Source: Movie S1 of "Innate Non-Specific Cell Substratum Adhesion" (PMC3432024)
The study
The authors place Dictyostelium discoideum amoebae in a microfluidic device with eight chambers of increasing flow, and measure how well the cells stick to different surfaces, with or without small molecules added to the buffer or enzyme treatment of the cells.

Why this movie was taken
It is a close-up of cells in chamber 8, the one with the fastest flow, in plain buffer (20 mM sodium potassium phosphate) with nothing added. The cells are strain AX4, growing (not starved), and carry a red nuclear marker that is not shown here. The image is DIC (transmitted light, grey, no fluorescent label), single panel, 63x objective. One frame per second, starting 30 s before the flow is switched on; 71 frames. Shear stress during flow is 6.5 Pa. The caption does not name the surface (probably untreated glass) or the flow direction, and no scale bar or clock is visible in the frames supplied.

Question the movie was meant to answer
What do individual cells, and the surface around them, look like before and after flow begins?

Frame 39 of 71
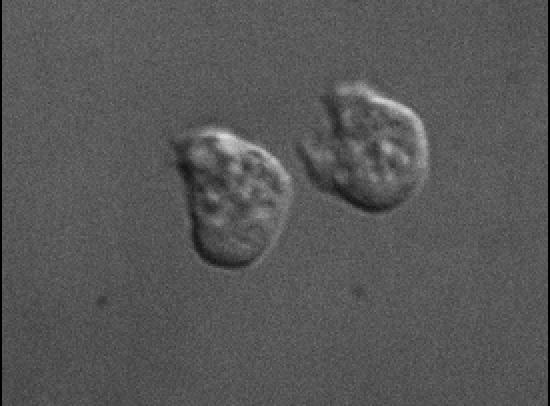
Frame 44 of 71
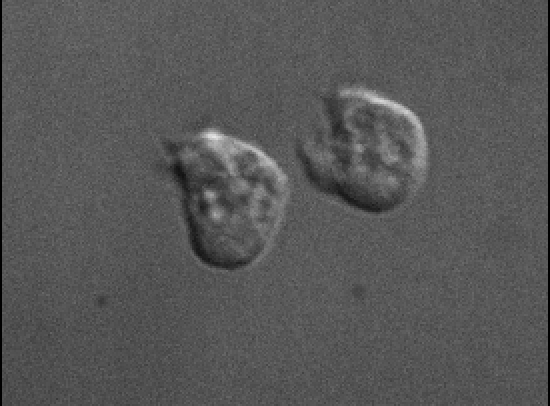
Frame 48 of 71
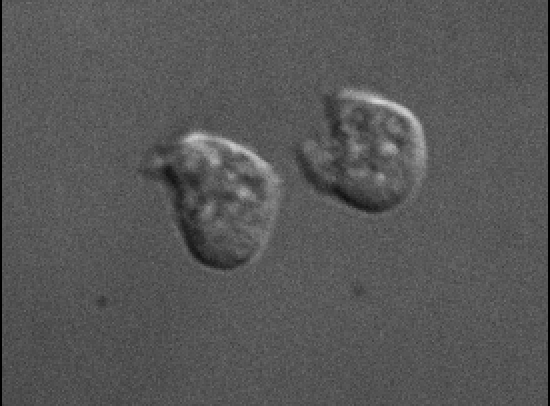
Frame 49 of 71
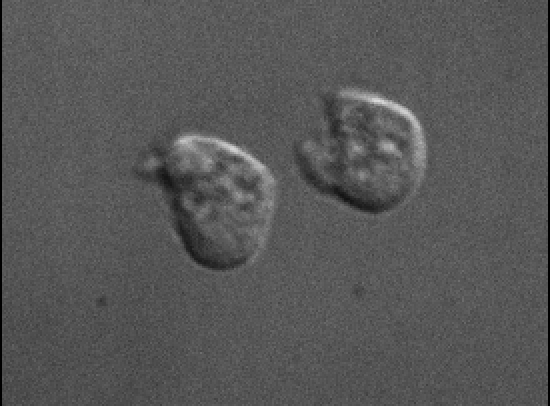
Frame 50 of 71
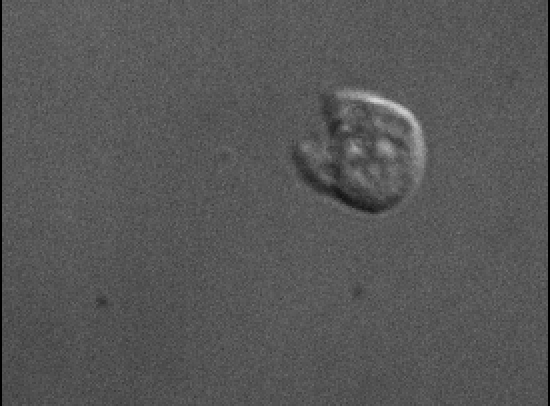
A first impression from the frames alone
Detachment has a visible precursor: an accelerating lean around a slipping lower end, and loss of a small rear corner one second before the cell vanishes. Seen: the front projection lengthens, the upper body moves farther each second, and the lower end lags and then slips. A small cusp on the neighbour-facing edge, present for several seconds, is gone in frame 49, and the cell is absent in frame 50. Inference: contacts fail in sequence, with the remaining ones taking more load, so the cusp may mark one of the last local tethers. The lean is far shorter than the hold of about 18 s, so failure may depend on a late triggering step such as rear release during crawling, and not on steady peeling from onset. One cell cannot separate these.

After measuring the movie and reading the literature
Amoeba slips faster and faster before flow removes it
In the one amoeba seen to detach some time after fast flow began, the whole cell outline moved in one direction at a growing speed during the last several seconds, the top more than the bottom, and then the cell was gone within a single one-second frame.

The authors write that cells detach within one second, with no advance notice and no related shape change. In this movie one cell detaches, and it does give notice. The claim is limited to that 1 of 1 cell; it was not repeated in the 2 cells of Movie S2, and its cause is untested.

Before flow the larger cell drifts slowly left, the way its projections point. At about frame 31, when flow should begin, its motion does not change. From about frame 39 it quickens, and in its last three steps it moves 2.4, 3.8 and 4.8 px per frame; the neighbour never exceeds 1.4. The numbers hold at three smoothing levels. Between frames 44 and 49 the upper edge moves 21 px and the lower end 6 px, so the cell leans while its lower end also yields. It is absent in frame 50.

Two parts of the first reading weaken. The rear corner is still present in frame 49, carried along with the cell, so it is not a lost tether. And although the kymographs suggest that the top moves first, fitted break points fall at frames 43-46 all round the edge. Near-simultaneous yielding is the safer description. Time constants range from 1.7 to 5.0 s, so no single growth law is claimed.

I favour runaway slip, in which remaining contacts carry more load as others yield (about 50%). DIC does not show contact area and flow direction is unknown, so this is inference. The strongest rival is a crawling burst: the motion keeps its pre-flow direction, and the large S2 cell sped up by 1.7 px per frame before flow without leaving. The final rise here is 2.65, larger than any other window in the four cells, and rear and lower end share it, which favours slip without proving it.

Movie S2 is a weak control, since both cells leave between frames 31 and 32, at about onset.

Figures 1, 2 and 4 and Table 1 show the device and population measurements, not single-cell motion. The nearest paper opened reports that Dictyostelium cells stop and round up before leaving, and a review describes load sharing and catastrophic lift-off. What is left as new is one cell's speed record; the most relevant title, on peeling under shear, could not be opened.

A ringed dot remains where the cell had been; residue and older debris cannot be told apart. Many cells, faster imaging, contact imaging and blocked crawling would decide it.

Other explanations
1. Active crawling burst, with detachment following by chance or because the contact thinned (about 30%). FOR: leftward drift before flow; the S2 large cell's burst without flow. AGAINST: rear and lower end accelerate with the front, and the final rise is larger.
2. Crawling triggers and flow finishes: rear release starts the slip (about 12%). FOR: late start. AGAINST: no discrete release seen; the corner persists in frame 49.
3. Gradual rise of flow or a late pressure pulse (about 5%). FOR: flow is not recorded. AGAINST: the neighbour has no matching acceleration; its largest step, 1.4 px, coincides with cell A's disappearance.
4. Stage drift, focus or splice (under 3%). AGAINST: neighbour and background steady. Two fixed dark spots recur with the same spacing in S2, so they are probably optical dust and are not used as evidence.

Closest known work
Nearest opened: PMC11592243, Dictyostelium under flow. Before detaching, cells extended pseudopods, stopped migrating, rounded with less contact, then detached. Same: a visible change precedes detachment. Differs: rounding and arrest at 10x; no accelerating slip in the passages read. Left as new: the speed record of one cell over its last seconds.
PMC6857480 (opened): review of detachment models; force per bond rises nonlinearly as bonds are lost; 'peel-off' versus 'lift-off' with catastrophic end. Same: the mechanism proposed. Differs: review, no measured Dictyostelium trajectory in the passages read.
PMC4172474 (opened): later adhesion paper with a microfluidic device; no pre-detachment slip in passages read. It cites Decave et al. 2002, 'Peeling process in living cell movement under shear flow', which I could not open and which could contain this result.
PMC8415421 (opened): upstream migration at low stress, detachment starting by 17 dyn/cm2. PMC3919814 (opened): migration along flow. PMC9197732 (opened): adhesion review. None describes the slip in passages read. PMC5603988: not available.

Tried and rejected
- Corner loss: tracers in checks failed; the one in a check was noisy but found no loss.
- First segmentation merged both cells; the second was jagged. Correlation tracking used instead.
- Top-first, bottom-last order: not supported by break points.
- A single exponential law (3.3 s): time constants vary 1.7-5.0 s between patches and the lower end prefers another form.
- Uniqueness of speeding up: the S2 large cell did so before flow (2 of 21 windows), with 1.2-3.0 px/frame over steps 26-30, peaking and then slowing.
- Jump of both S2 cells at step 10: apparently global.
- Leftover dot: not detectable through the cell texture, so residue and older debris cannot be separated.
- No length scale, so no speeds in micrometres.

